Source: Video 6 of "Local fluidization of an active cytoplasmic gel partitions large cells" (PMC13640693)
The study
The authors use cell-free cycling cytoplasmic extract from Xenopus laevis eggs, prepared with actin intact, together with frog and medaka embryos, to study the mechanics of how cytoplasm is organised after mitosis.

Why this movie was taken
It measures large-scale cytoplasmic motion in untreated actin-intact extract during late anaphase. There is no cell cortex. Left panel: 0.5 µm fluorescent beads coated with PEG so that proteins do not bind them (cyan dots), with EB1-mApple (magenta), which marks microtubule plus ends and shows asters and centrosomes. Right panel: the EB1 image in grey, overlaid with bead velocity arrows averaged over 40 s and coloured by direction (colour wheel, top right); black arrows are centrosome velocities. Maximum projections of 3 z-planes, 10 s apart; printed clock 0:00:00 to 0:02:20. Scale bars 200 µm; arrow scale 30 µm/min.

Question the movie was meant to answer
How do beads and centrosomes move in and around a pair of asters, in which directions, and does the motion differ between regions?

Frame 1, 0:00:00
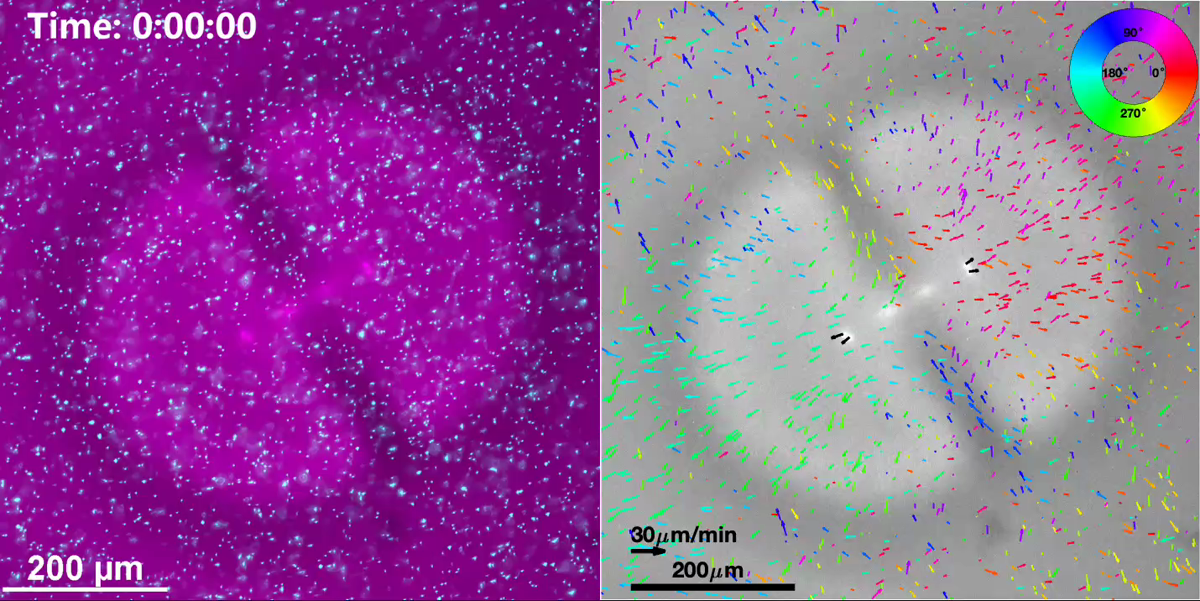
This is undiluted egg cytoplasm with no cortex. As mitosis ends, each spindle pole grows a huge microtubule aster, marked by EB1-mApple on its growing plus ends. In frog eggs, such asters carry centrosomes apart before cleavage. Dynein pulling on microtubules from sites throughout the cytoplasm is one proposed driver; actomyosin, intact here, may also contribute. Because the PEG-coated beads should not bind motors or filaments, they report how the surrounding cytoplasm moves: whether it stays still while centrosomes slide through it, or travels with them.

The sister asters are already hundreds of micrometres across and are separated by an EB1-poor gap, bridged near its centre by two bright EB1 patches, probably the spindle remnant. Each pole carries two black arrows, suggesting that its centrosomes have already duplicated and split. Each pair is heading away from the other pole.

The cytoplasm is moving too. Beads in each aster travel outward with their own centrosomes, typically at about 11 µm/min in the lower-left aster and 8 µm/min in its sister, so the asters seem to carry their contents. In the gap, beads instead stream inward along both arms toward the midpoint at about 6–8 µm/min, as expected if cytoplasm replaces departing material. Outside, motion is more mixed, although beads ahead of the lower-left aster also move outward. The arrows alone cannot identify the force generator.

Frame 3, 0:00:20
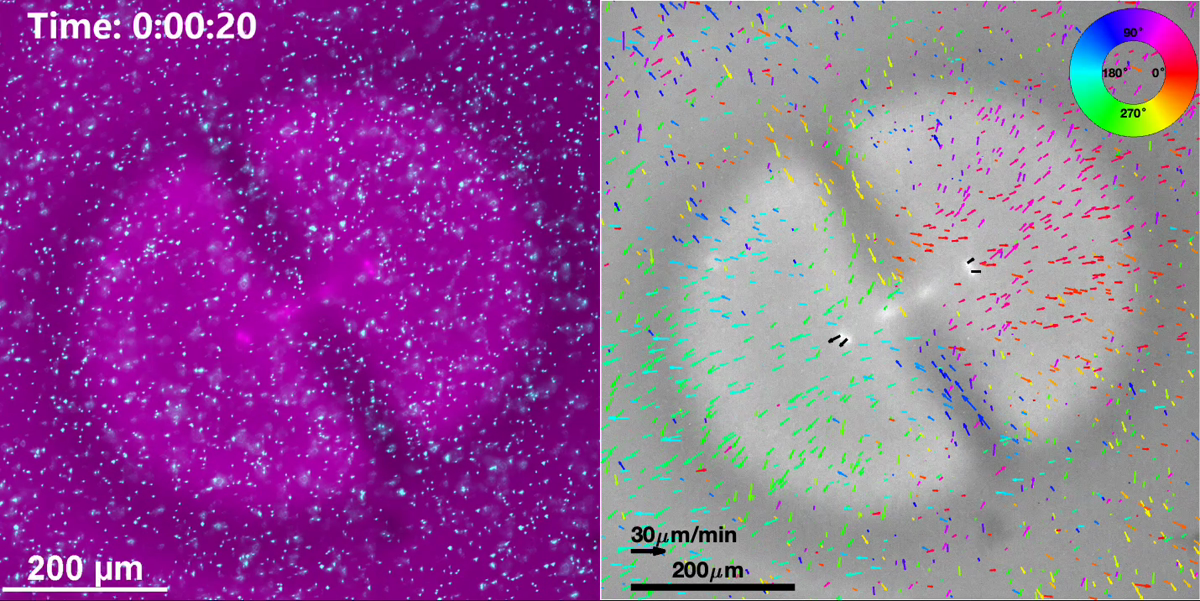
Both asters keep growing as they carry cytoplasm outward. Over 20 s the EB1-rich edge of the lower-left aster advances about 12 µm where it faces away from its sister, and the far edge of the sister about 9 µm. Each centrosome pair shifts only 3–4 µm away from the midpoint, and nearby beads drift at similar speeds. The edge therefore outruns the material inside it, probably because new microtubules polymerise and nucleate at the periphery on top of the bulk transport.

The beads also refine the "carried along" picture. Their paths fan out toward the flanks of each aster, so the interior is deforming, not translating as a rigid body. Pulling distributed along radial microtubules could do this, but so could pressure or contraction elsewhere in the gel. Inflow along both arms of the gap persists, and the gap stays EB1-poor, consistent with cytoplasm refilling it. Because velocities are averaged over 40 s, this interval cannot reveal brief accelerations.

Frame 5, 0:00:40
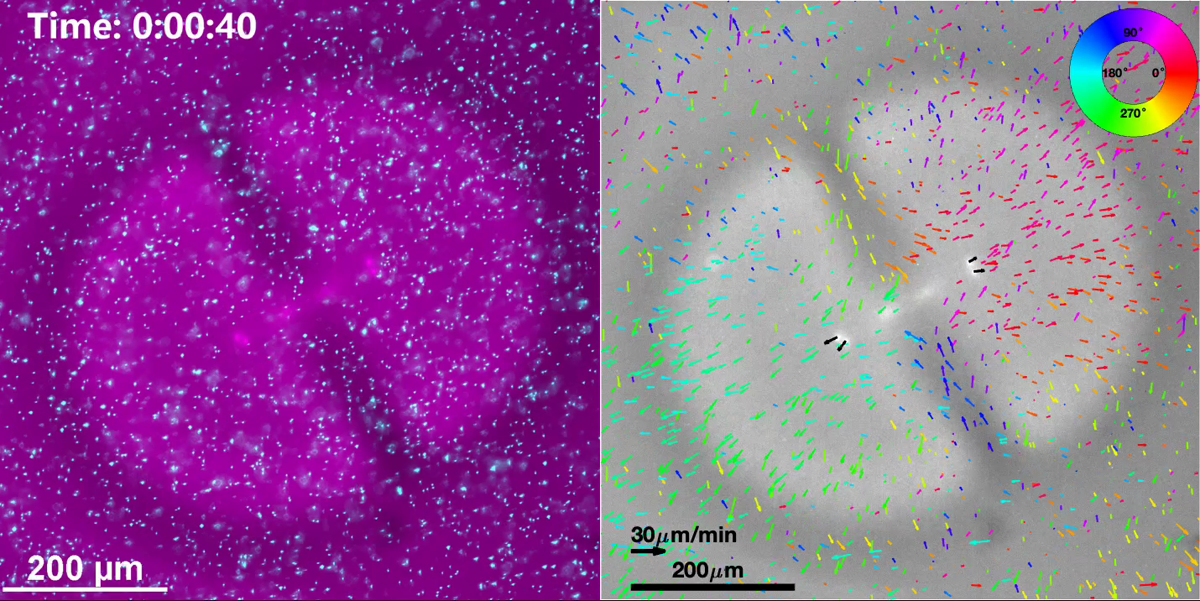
The asters keep up steady growth and outward transport, with no change of phase. The lower-left aster's EB1 edge again advances about 11–12 µm in 20 s, whereas its centrosomes and the beads around them shift only 3–4 µm, supporting polymerisation on top of bulk movement.

The beads now show how the regions connect. Cytoplasm still streams in along both arms of the gap, but near the midpoint some beads turn sideways and head into one aster or the other. Inflow therefore seems to feed the space behind the departing asters, as expected for a nearly incompressible material.

Beads in the outer half of the lower-left aster typically move at about 13–14 µm/min, a little faster than its centrosomes (about 11) and the beads behind them (about 8), so its interior is probably stretching modestly. Its sister shows no such gain ahead of its centrosomes: beads there keep to about 8 µm/min. Peripheral pulling on longer microtubules could stretch an aster, but contraction or pressure remain possible. Just beyond the edge, beads facing the lower-left aster's pole move outward with it, while those by its upper flank are slower and disordered, so coupling to the surroundings is uneven.

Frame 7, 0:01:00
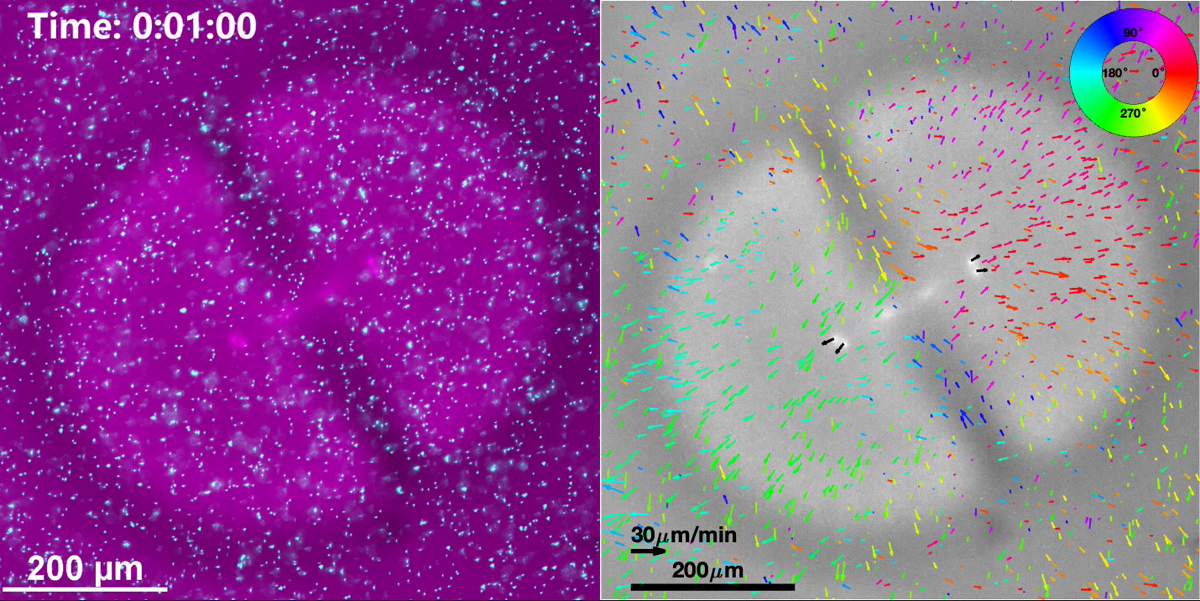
The asters keep growing and separating, but a slow shared drift along the gap, toward its lower mouth, is now added to their outward motion. Outward travel in both asters swings by about 10° in that direction, because beads that were moving straight away from the sister aster now also move along the gap at about 2 µm/min. Cytoplasm outside the asters gains the same component, so this is probably bulk flow or sample drift affecting the whole field, not a new force made by either aster. The order of bead motion inside the asters was already high and does not rise.

The drift explains an asymmetry in refilling. The upper arm, where inflow runs with the drift, now carries a nearly continuous stream to the midpoint at about 11 µm/min, with some beads veering toward the sister aster. The lower arm, where inflow opposes the drift, still flows inward but slows to about 5 µm/min. Centrosomes keep much the same speed, so the asters show no sudden pull, although overlapping 40 s averages would blur one.

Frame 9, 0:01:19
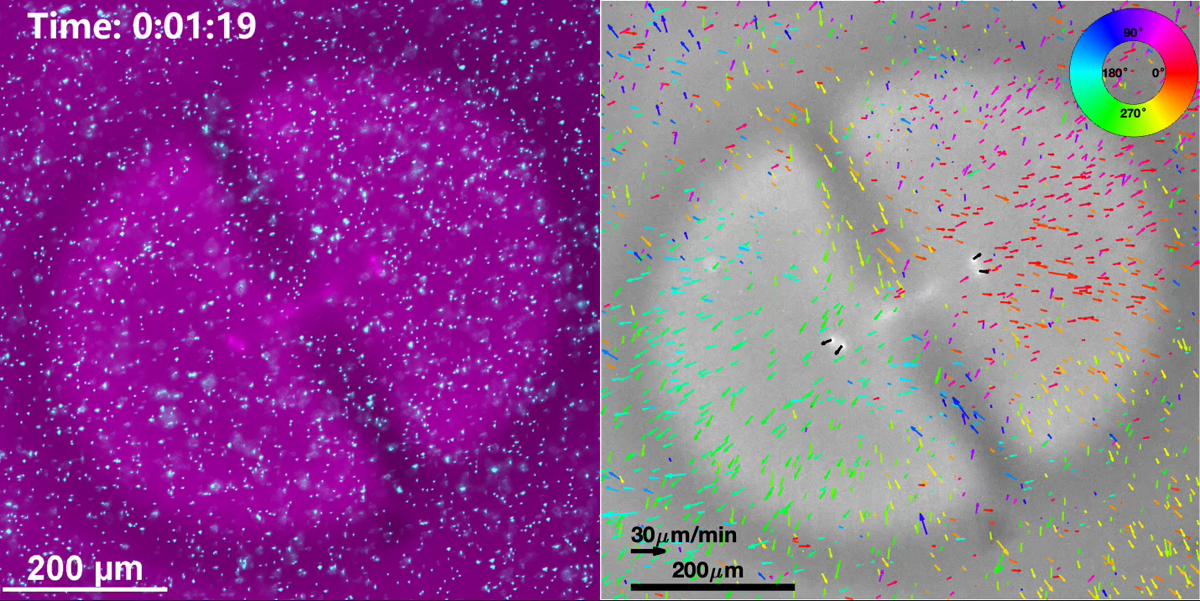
The sister asters keep carrying cytoplasm apart without a visible change of phase, and the regional differences are now clear in the upper-right aster. Beads between its centrosomes and far edge move outward in an ordered fan at about 8 µm/min, close to the pace of the centrosomes. This aster is therefore widening sideways but, unlike its sister, shows no clear stretch along the separation axis. Beads in its upper corner beside the gap, which had been creeping outward, now show almost no net motion, probably because the shared drift toward the lower gap mouth cancels their outward movement.

Just beyond the far edge, beads advance only slowly, and several travel along the aster's border, whereas beads ahead of the lower-left aster still move outward at about 10 µm/min. Displaced cytoplasm may be slipping around the upper-right side, so coupling to the surroundings seems to differ between the two sides.

Both gap arms still flow inward, the upper about twice as fast as the lower. Near the midpoint, some beads from the lower arm turn into the lower-left aster, again consistent with cytoplasm filling in behind it. The EB1 patches on the bridge between the poles have faded by about a third, proportionally more than the asters, so the spindle remnant is probably losing growing microtubule ends.

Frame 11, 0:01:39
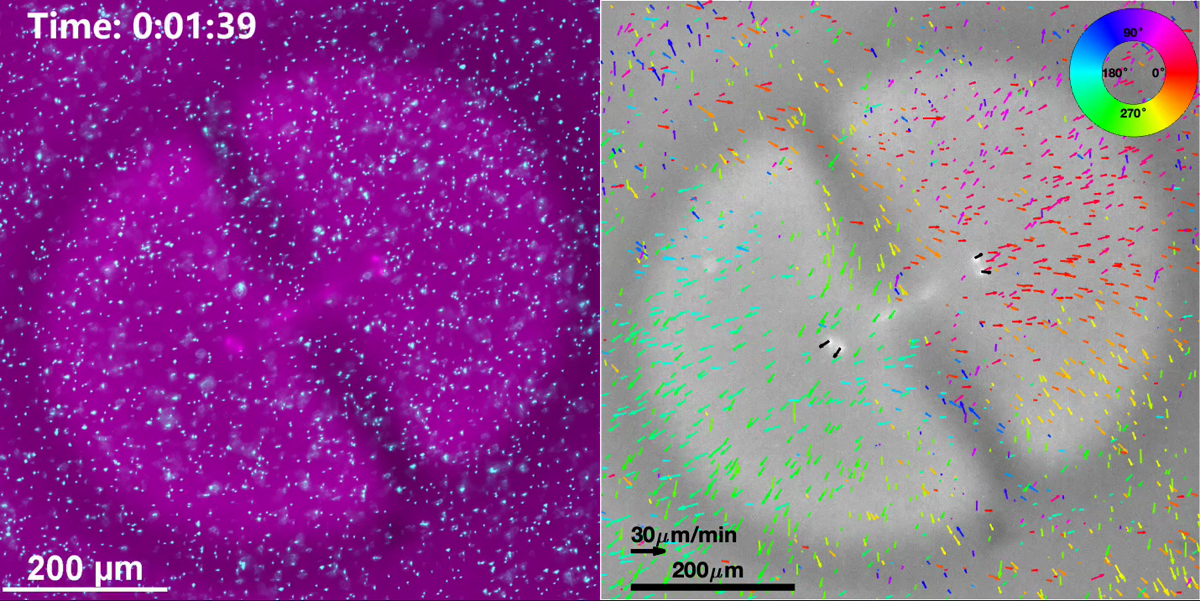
The asters continue to grow and carry cytoplasm apart at the same pace. The lower-left aster's EB1-rich edge advances about another 11–12 µm, and beads on both sides of that border still stream outward together, at about 13 µm/min inside and 11 outside. That order was present from the start, so the outward stream already reached past the growing microtubules instead of being switched on as they arrived. Pressure or shear ahead of the edge, or a gel linking aster and surroundings, could produce it. Beads beyond its upper flank remain slower.

Refilling has become lopsided. The upper arm still carries cytoplasm inward at about 10 µm/min, but net inflow along the lower arm has dropped to about 2 µm/min, with some beads there stalled or sideways. The shared drift along the gap, now about 3 µm/min, accounts for much of this: measured relative to the drifting asters, both arms still fill at roughly 5–7 µm/min. Beads along the upper arm's inner border angle into the lower-left aster, and some leaving the lower arm turn the same way, so refilling may occur along the aster's inner face as well as at the midpoint. The centrosomes keep a similar slow outward drift, so nothing suggests that the separating drive has weakened.

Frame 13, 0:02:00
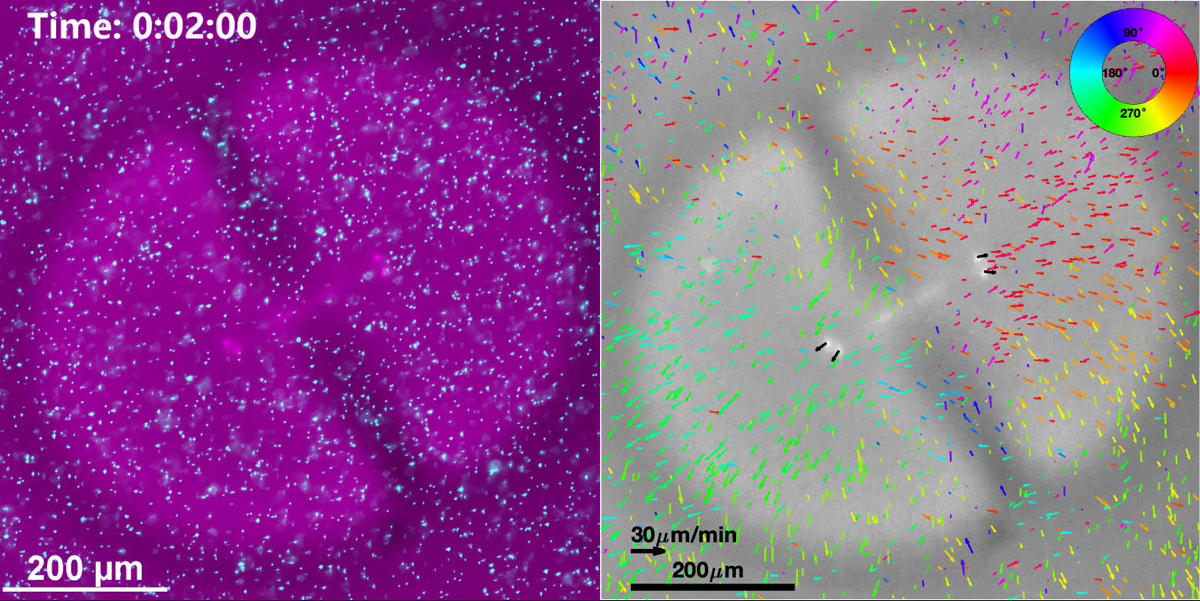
The asters still grow and carry cytoplasm apart, and flow around the lower lobe of the upper-right aster hints at a return path. Beads inside fan from the pole toward the far edge and lobe, while beads just outside the lobe move outward and down its flank at about 10 µm/min. Near the tip, some turn toward the gap's mouth, and others run inward along the lower arm. Deeper in, they split, some veering into each aster. Displaced cytoplasm may thus slip around this side and help refill the gap, as expected for a nearly incompressible material. However, the shared drift along the gap, now nearly 4 µm/min, supplies about half of the outward motion outside the lobe, and no single bead is followed around the whole loop, so the circuit is only a guess from local velocities.

Lower-arm inflow stays weak, at about 3 µm/min overall, clearest in its outer part and nearly lost close to the midpoint. Upper-arm beads still move inward at about 10 µm/min, many angling into the upper-right aster. Both centrosome pairs keep drifting outward at about 10 µm/min. Beads ahead of the lower-left pair are faster, near 13 µm/min, so that aster probably goes on stretching; those ahead of the upper-right pair are not.

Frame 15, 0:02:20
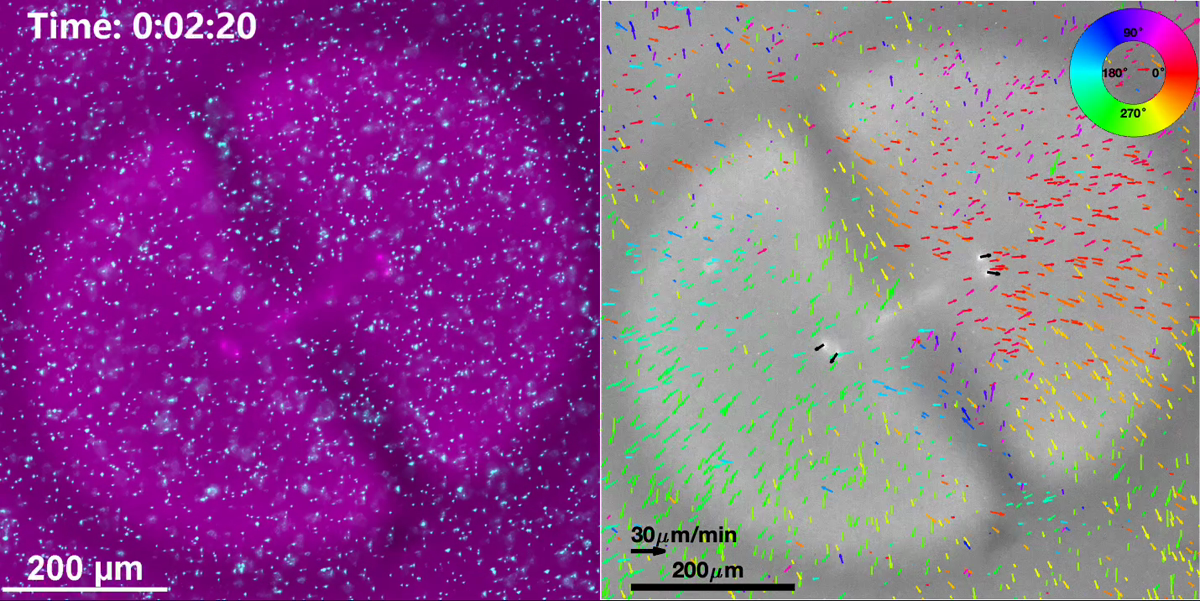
The asters end the movie still growing and separating. More beads in the lower lobe of the upper-right aster now stream from the pole toward the outer flank and tip, at about 8 µm/min, as its EB1-rich far edge advances another 6–9 µm. Much of that motion is the shared drift along the gap, now a little over 4 µm/min; relative to the aster as a whole, the lobe moves outward no faster than at the start. The beads therefore do not show that the lobe has become newly coupled to the aster.

Beads below the lobe's tip still turn toward the gap's mouth, and lower-arm beads run inward, somewhat faster than before at about 5 µm/min, and split between the asters. The upper arm flows inward at about 9 µm/min.

Within each pair, centrosome arrows point outward but diverge slightly, so sister centrosomes probably separate slowly while being carried along. Both pairs keep about 10 µm/min. Over the movie, then, asters and cytoplasm move outward together. The poles have moved about 44 µm further apart, yet the EB1-poor gap has widened by only about 10–25 µm, so the asters' inner faces probably grow back toward the midline while cytoplasm flows in. The motion alone does not distinguish dynein from actomyosin.

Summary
In this cortex-free cytoplasm, two microtubule asters grow from the poles of a finished spindle, and cytoplasm and centrosomes move outward with them. At 0:00:00 the asters are already hundreds of micrometres wide, with an EB1-poor gap between them and cytoplasm streaming in along both gap arms. By 0:02:20 the lower-left aster's leading edge has advanced about 80 µm (36 µm/min) and the far edge of its sister about 60–70 µm (29 µm/min). The centrosomes moved 20–27 µm, at roughly 9–11 µm/min, and the poles went from about 184 to 228 µm apart. The edges outrun the beads by about 21–23 µm/min, probably because microtubule growth adds to bulk transport; egg-extract asters elsewhere grow at about 20–22 µm/min (PMC5207775). The lower-left aster probably stretches modestly along the separation axis; its sister shows no clear axial stretch. From about 0:01:00 a shared drift along the gap, reaching about 4 µm/min, turns the flow in both asters toward the lower gap mouth and weakens lower-arm inflow. EB1 on the spindle remnant fades by almost half. The force generator remains unidentified: dynein pulling and actomyosin contraction both remain possible.

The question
The movie answers this clearly for direction and region, and only partly for mechanism. Within each aster, beads and centrosomes move away from the sister aster together, with beads fanning toward the flanks (0:00:20, 0:01:19). Centrosomes drift at 9–11 µm/min; beads ahead of the lower-left pair average about 12–13, those ahead of the sister pair about 8. Beads move outward both behind and ahead of the centrosomes, so the asters are not sliding through still cytoplasm, as also reported for separating egg-extract asters, with inward flow between them (PMC7759381). In the gap, beads move inward along both arms, roughly at right angles to the separation axis, and some turn into either aster (0:00:00, 0:00:40, 0:02:20). The upper arm stays at about 8–11 µm/min, while the lower falls from 6–8 to 2–5. Outside, motion is mixed: outward ahead of the lower-left aster, but slower and partly along the border of its sister (0:01:19). Return flow around that aster is only a guess, since the shared drift contributes to it, and this is one thin stack of one aster pair.

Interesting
1. The gap stays EB1-poor although cytoplasm keeps entering it and the asters keep growing, and it widens far less than the poles separate. Microtubule ends may be actively removed there; in other egg-extract work, zones carrying the chromosomal passenger complex disassemble both microtubules and F-actin between asters (PMC7759381). Persistence is clear, the cause a guess. Inhibit Aurora B and track EB1 and beads together.

2. The two centrosomes in each aster move apart, from roughly 10–12 to about 20 µm between 0:00:00 and 0:02:20, on slightly diverging paths. The fanning flow may help separate them, or motors such as Eg5 may push. I am moderately sure of the separation, less of the cause. Compare their divergence with that of nearby beads, with and without Eg5 inhibition.

3. A darker EB1 band surrounds the asters and moves outward with their edges. Growing microtubules may deplete free EB1, or the edge may reorganise other cytoplasmic material. Confidence is low, because out-of-focus light or display scaling could contribute. Image an inert dextran and labelled tubulin alongside EB1, using raw intensities.

